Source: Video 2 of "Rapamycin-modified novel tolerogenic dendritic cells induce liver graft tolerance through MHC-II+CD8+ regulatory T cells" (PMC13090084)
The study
The authors make tolerogenic dendritic cells (Rapa-tolDCs) from rat mesenchymal stem cells with low-dose GM-CSF and rapamycin, infuse them into liver-transplanted rats, and co-culture them with rat CD8+CD45RClow/− regulatory T cells to study how the two cell types interact.

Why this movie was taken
It belongs to a set of confocal movies of the co-culture, untreated or with a drug acting on the IDO pathway. Here the drug is probably 1-methyl-tryptophan (1-MT), used as an IDO inhibitor. Red is PKH26, a membrane dye loaded into the Rapa-tolDCs; green is CFSE, a dye loaded into the CD8+ Tregs. Single field, two colours merged. The text says 6 days of co-culture, the figure legend says collection on day 4. Frame interval and scale are not given, and it is not stated whether the frames are a time series or a focus series.

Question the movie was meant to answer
With the drug present, does labelled material pass between the red and green cells, and in how many cells?

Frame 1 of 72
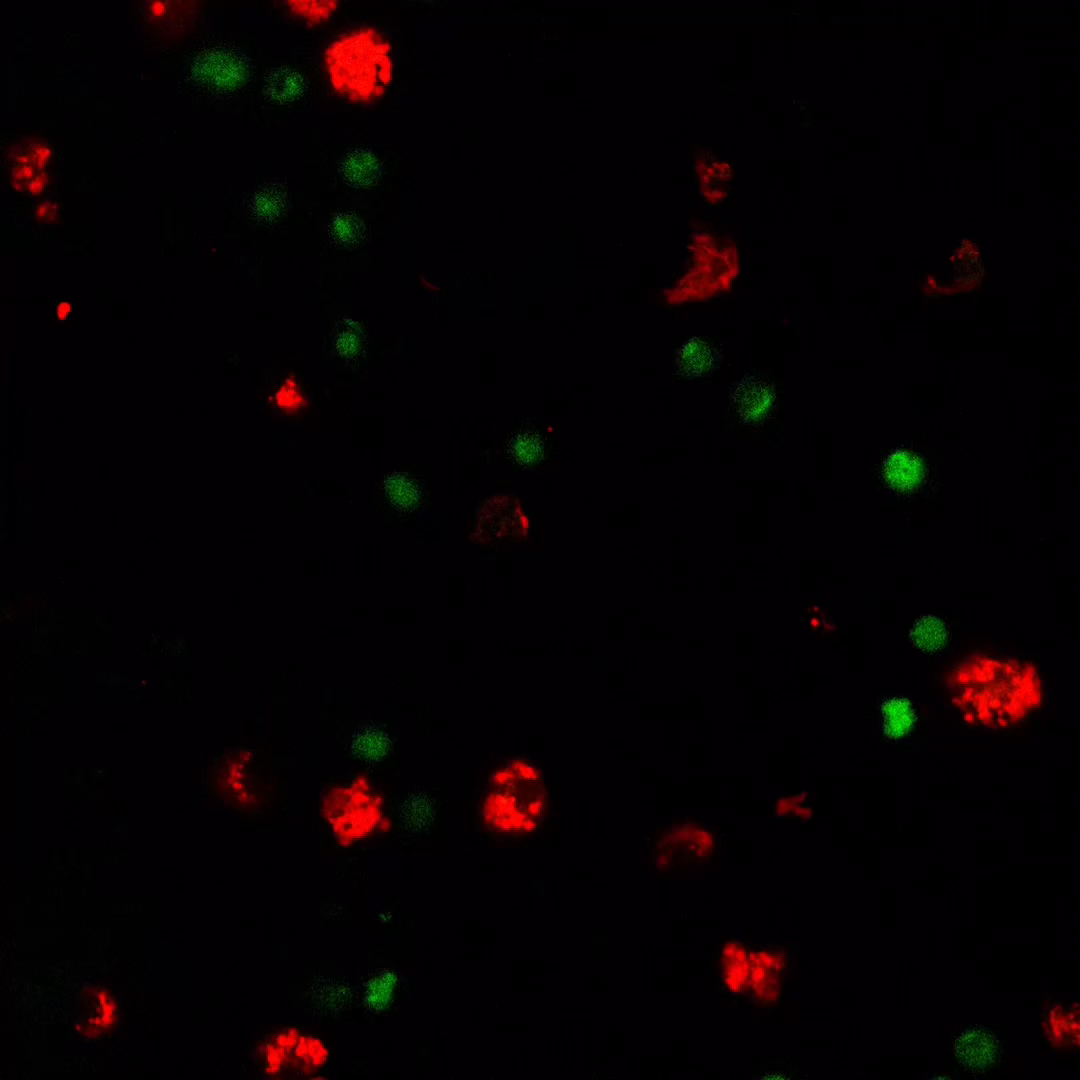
Two immune partners share this culture. Tolerogenic dendritic cells carry PKH26 in their membranes, and smaller CD8+ Tregs carry CFSE bound to their intracellular proteins. In other work, dendritic cells using IDO turn tryptophan into kynurenines, which restrain effector T cells and favour regulatory ones. Cells can also pass membrane to each other through contact, by trogocytosis, or in vesicles. The drug here, probably 1-MT, should block the IDO route; the test is whether labelled material still passes, although neither dye reports IDO activity itself.

At this point the two populations remain largely distinct. The dendritic cells hold PKH26 in coarse clumps, often around a dark space that is probably the nucleus, as expected if days of membrane turnover have carried surface dye into endosomes and lysosomes. The Tregs are compact and filled with diffuse CFSE; their uneven brightness could reflect division, uneven loading or focal depth. A few Tregs lie beside dendritic cells, including two flanking one granular cell, but I see no convincing double-labelled cell. Small PKH26 bodies lie apart from the large cells, one next to a Treg. They may be vesicles, debris or out-of-plane cell parts, so they offer a possible route for transfer, not evidence of it.

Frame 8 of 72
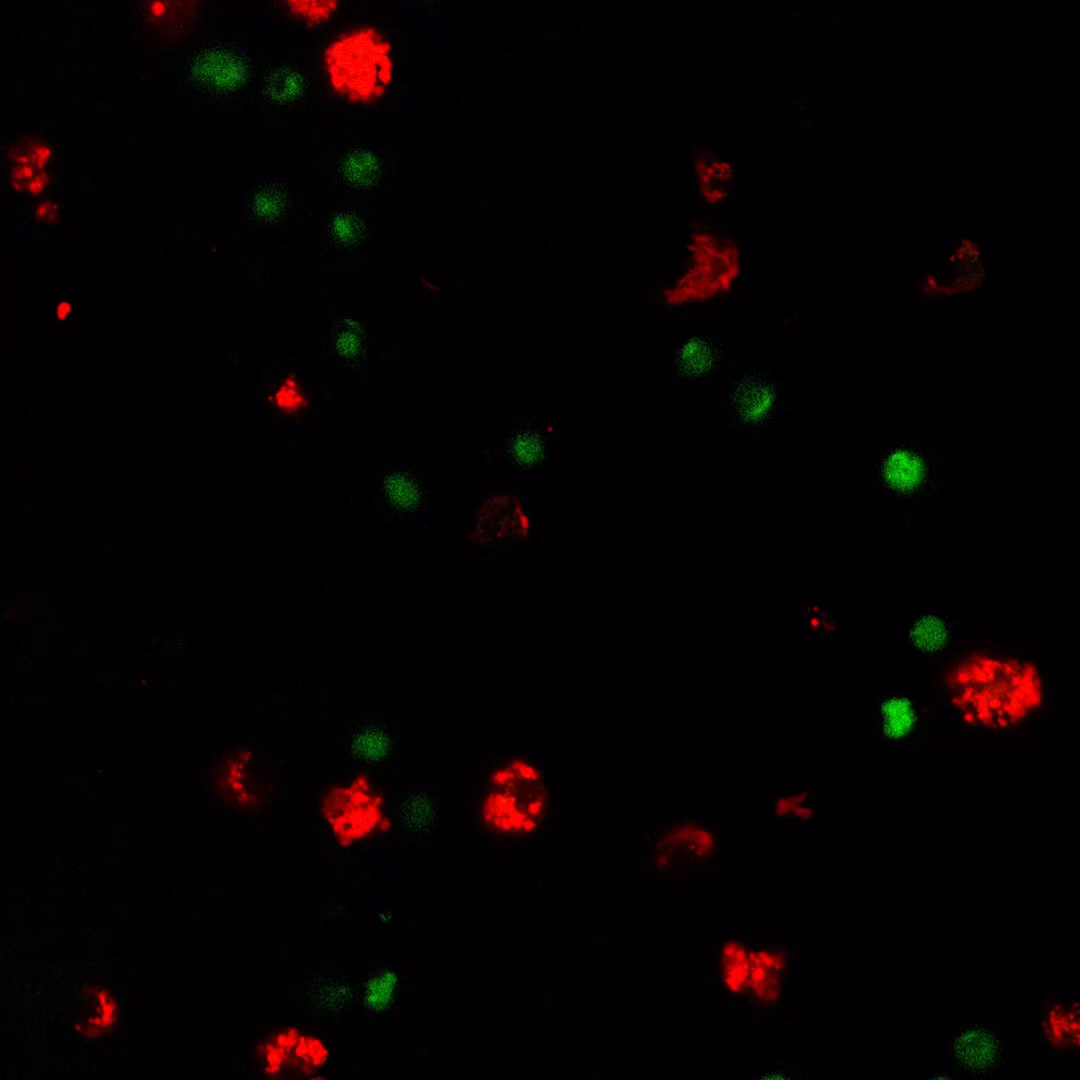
Neither population visibly changes over this interval. Each Treg keeps its place, outline and CFSE level, and the dendritic cells keep even the arrangement of their PKH26 clumps. The small PKH26 bodies have not moved toward or joined any Treg, so no transfer is seen.

This stillness says little about the drug. In living cells, endosomes usually shift within seconds to minutes and T cells crawl within minutes, so either very little time has passed or the cells are fixed or the image is simply held. The unchanged focus also gives no sign yet of moving through depth.

The Tregs flanking the large granular dendritic cell remain separated from it by a narrow unlabelled gap, so they are neighbours without demonstrated contact. One thin-rimmed dendritic cell, away from the Tregs, may hold a faint CFSE haze inside its PKH26 rim. That makes it a possible double-labelled cell, but the signal is too weak to separate uptake from overlap or background.

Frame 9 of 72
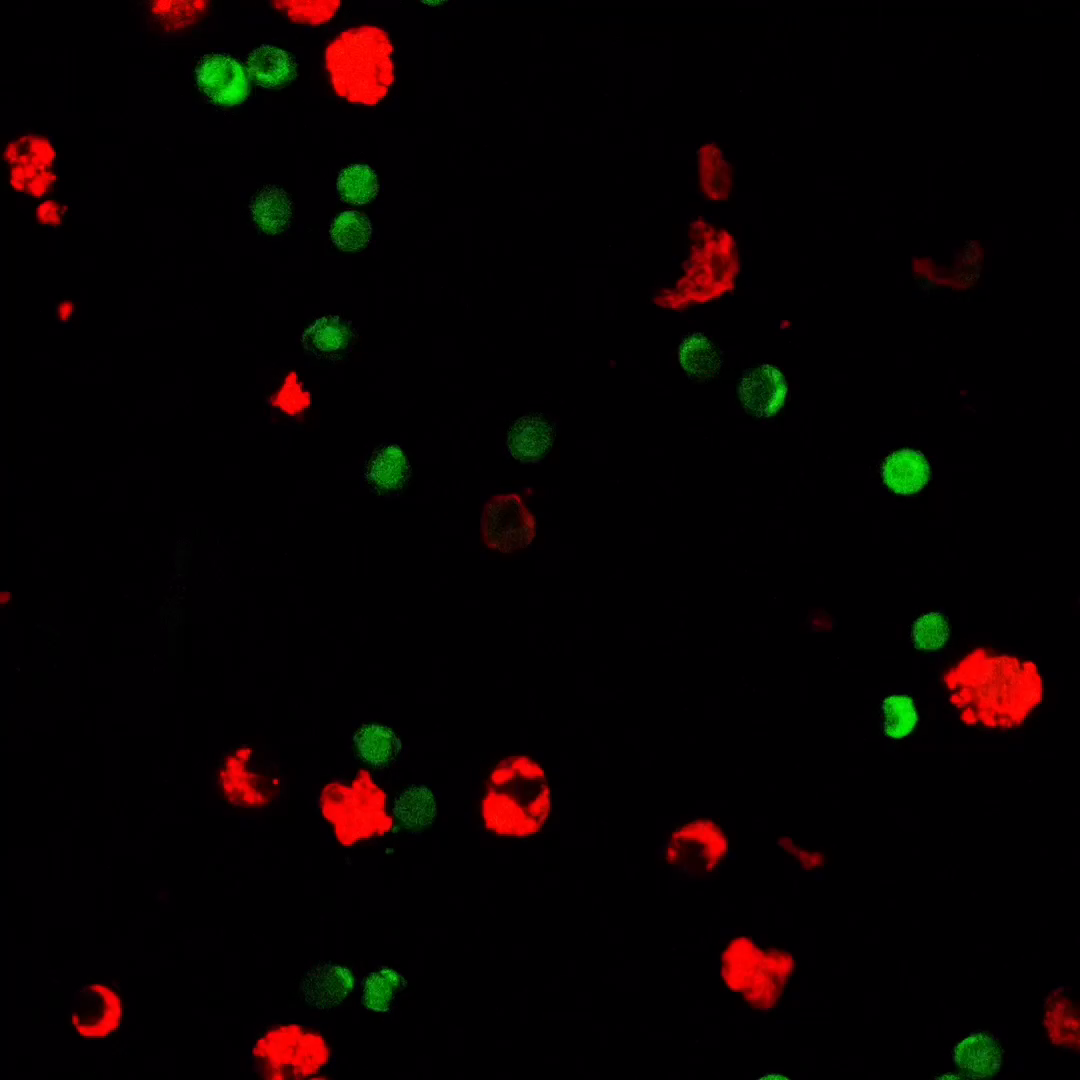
The Tregs seem to be alive and shifting locally, while most dendritic cells stay where they were. Several Tregs move by up to about half a cell width in different directions, which argues against stage drift or a simple change of depth. Nearly all cells also sharpen and brighten together, so the focal plane has probably changed too; the brighter CFSE and PKH26 do not mean more dye or new uptake. After frames of complete stillness, this abrupt step suggests that the earlier image was held, so it was not evidence of fixation.

One Treg now appears to abut a lobed dendritic cell, with small CFSE fragments at and near the border. That would allow contact-dependent exchange, but neither cell has visibly gained the other's dye. The dendritic cell in the middle of the group now shows a thin PKH26 rim around a faint CFSE-like haze, a second weak double-label candidate. The PKH26 speck beside the nearby Treg is gone, but its fate cannot be traced.

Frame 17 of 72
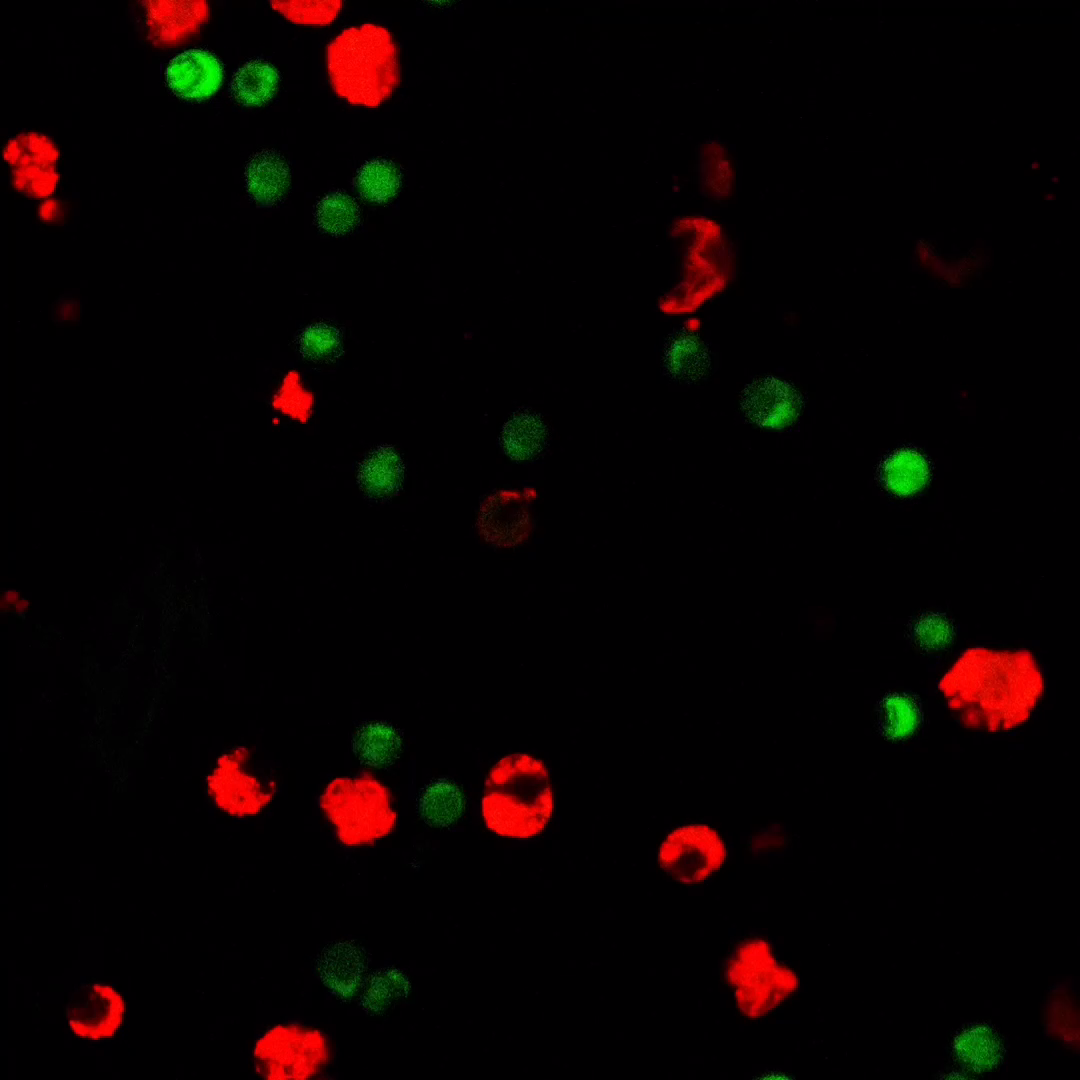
The optical section has probably moved to another depth through the same dendritic cells, while the Tregs have crawled between the two views. The dendritic cells keep their positions, but their cut outlines change together: dark spaces narrow in some, crescents close or thin in others, and the lobed cell looks rounder. Such a coordinated change across well-anchored cells fits a new plane better than each cell remodelling its cortex, so the lost lobes are not evidence of retraction.

The Treg that abutted the lobed cell now lies in the gap before the next dendritic cell, more than half its own width away and still round, so this is more than a fixed cell cut at a new level. It carries no visible PKH26, and the CFSE fragments at the border are out of this plane. No detectable dye marks the earlier apposition, though bright PKH26 could hide a little CFSE in the partner. Elsewhere one pair of Tregs has parted and a group of three has rearranged, so the Tregs are alive and only loosely held. The direction of their movement in time is unknown.

A PKH26 body now lies between the curved upper dendritic cell and the Treg below. It could be a vesicle or the tip of a process, but uptake is not shown. The thin-rimmed central cell has PKH26 gathered at one edge, and its CFSE-like haze persists around a darker centre.

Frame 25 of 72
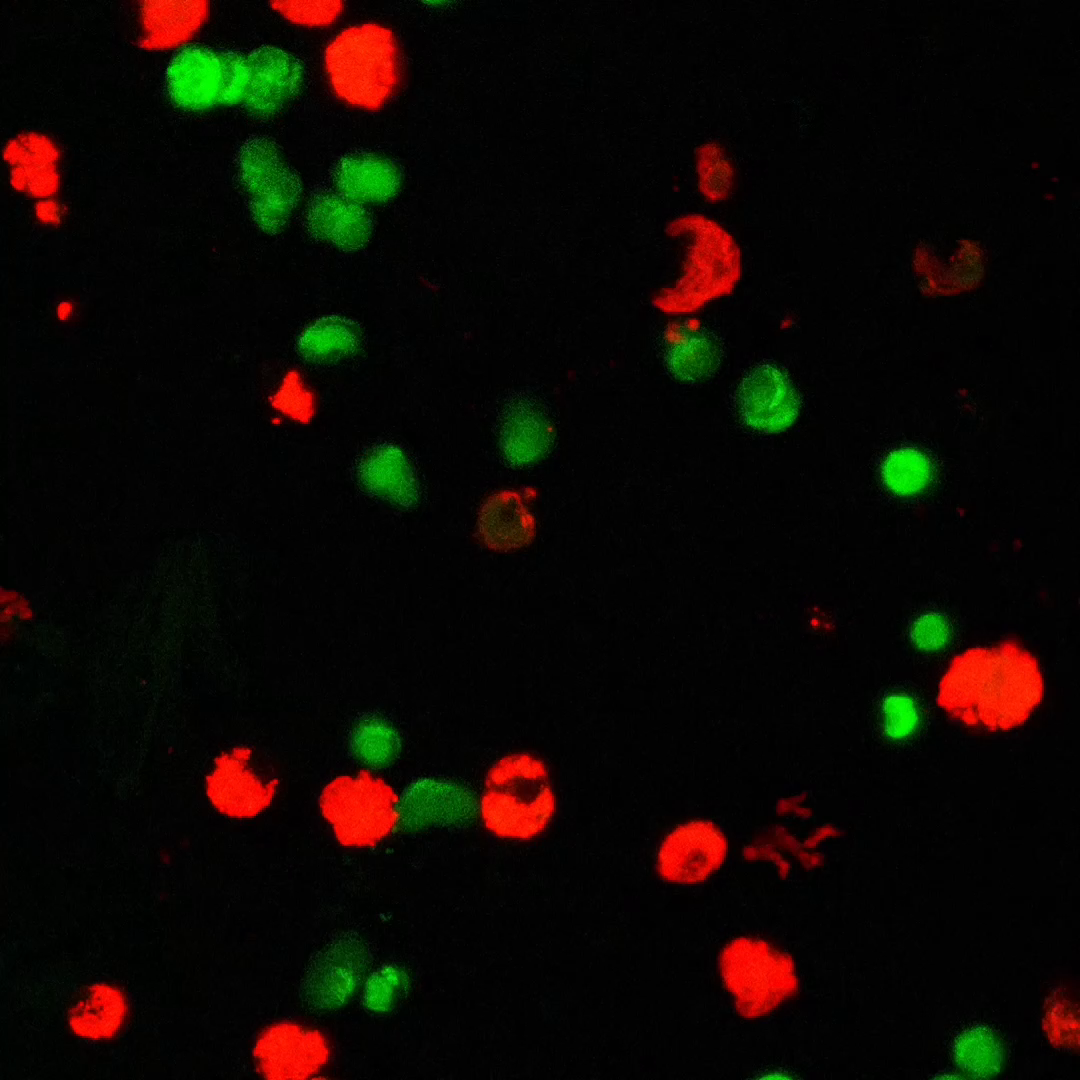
The Tregs have probably not all stretched or fused; this image seems to combine several focal planes into one. The Treg between two dendritic cells now spans the whole gap, joining the positions it held in the separate views, and CFSE fragments reappear nearby. Other Tregs look doubled, as mobile cells would if they crawled while the focus stepped through them, while the better-anchored dendritic cells stay sharp and their dark centres partly fill in. Contacts seen only here, such as a Treg bridging two dendritic cells, need never have existed at one moment.

Small PKH26 bodies and branched fragments now show across the culture. They may be vesicles and membrane shed by adherent dendritic cells, but PKH26 also forms particles with protein that cells take up and that look like labelled vesicles [PMC12087298]. Two bodies overlap the Treg below the curved dendritic cell, and a speck sits at the central Treg's edge. The thin-rimmed cell and one farther right show a clearer CFSE-like haze. All are candidates for transfer. Overlap alone proves little here, because a body above or below a Treg would appear inside it; for the hazes, autofluorescence is also possible.

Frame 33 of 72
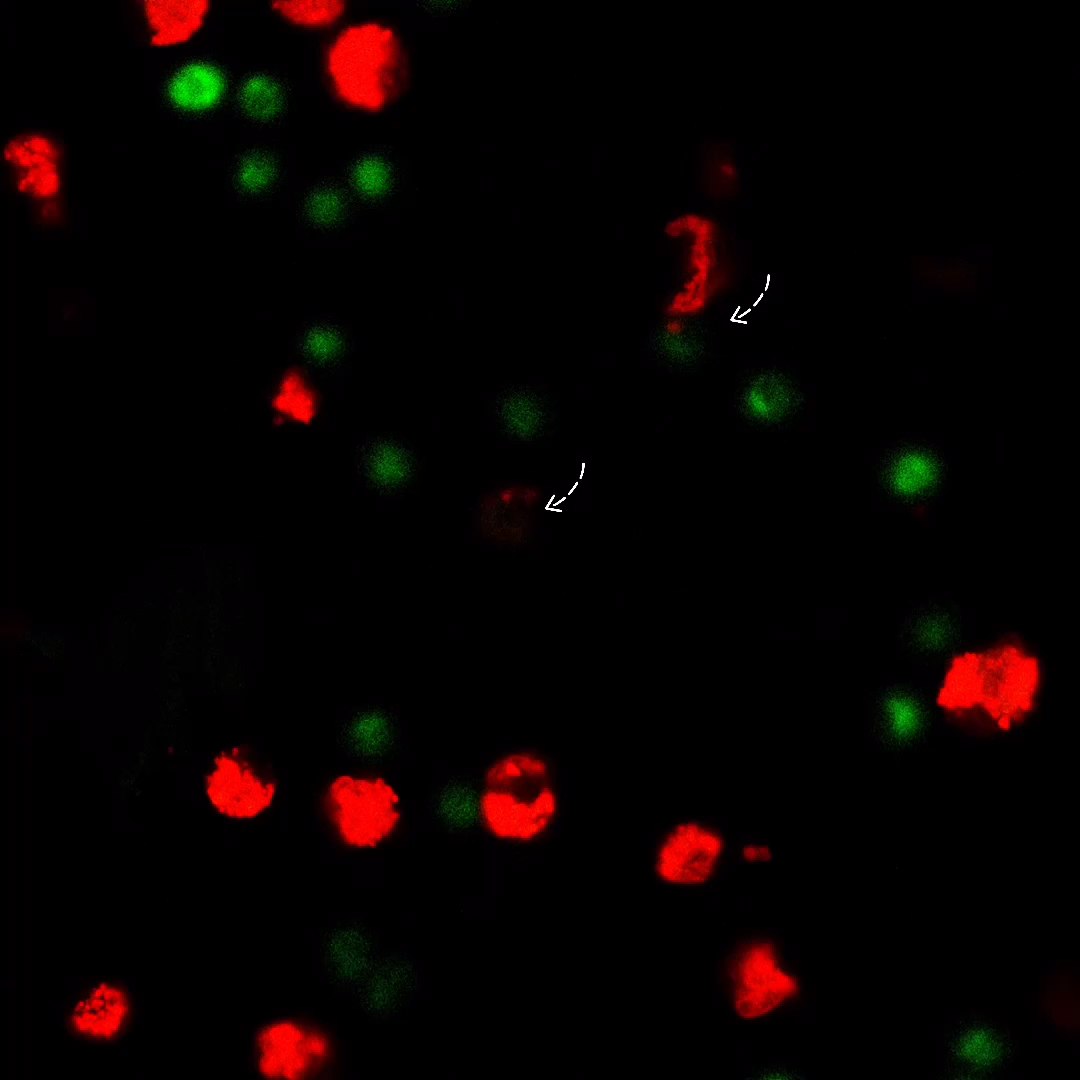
The dendritic cells and Tregs have not lost their dye or separated anew; the series has probably returned to a single focal plane. The Treg that seemed to span two dendritic cells is again compact and lies beside the ring-shaped one, so the bridge was several positions of one crawling cell. CFSE is dim in almost every Treg, as expected if this plane cuts them near one pole.

The authors' arrows mark two candidate exchange sites among roughly twenty Tregs and nearly as many dendritic cells, so any detectable transfer looks rare here. Below the curved dendritic cell, a PKH26 body sits at the Treg's upper edge. It lies on a different part of the edge from the body at frame 17, and the combined view showed more than one body, so the two need not be the same. This supports close apposition, perhaps a vesicle or a nibbled membrane piece, but not internalisation. The thin-rimmed cell shows only faint PKH26 and a barely detectable haze, leaving its double label unconfirmed. Without an untreated comparison, these sites cannot show whether the drug reduced transfer.

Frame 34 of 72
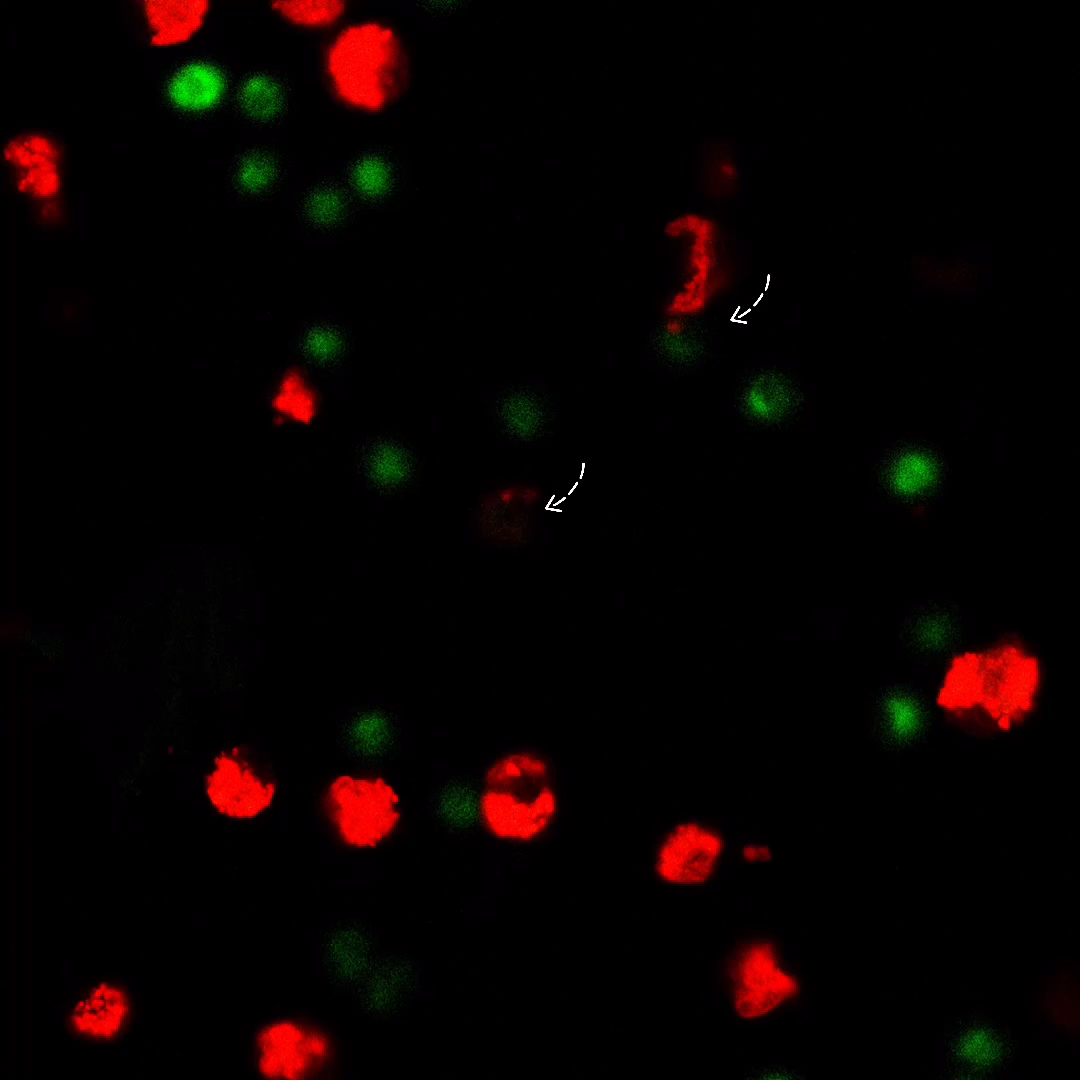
Neither population changes here: every Treg keeps its position and CFSE level, and the dendritic cells keep the same PKH26 clumps. The PKH26 body at the upper edge of the Treg below the curved dendritic cell neither advances into the Treg nor detaches. This is probably the same image held on screen, so the stillness cannot show that the contact is stable or that the drug has stopped transfer.

The other marked cell carries only dim PKH26, with a few brighter spots along one side. In its sharper views it is about a fifth wider than a typical Treg, matching only the largest Tregs and the smaller dendritic cells. I have been treating it as a dendritic cell, but size does not settle its identity. It could be a poorly labelled dendritic cell, or a large Treg that acquired PKH26-bearing membrane. Clear CFSE within it would favour the second reading, and in this plane only a trace is present.

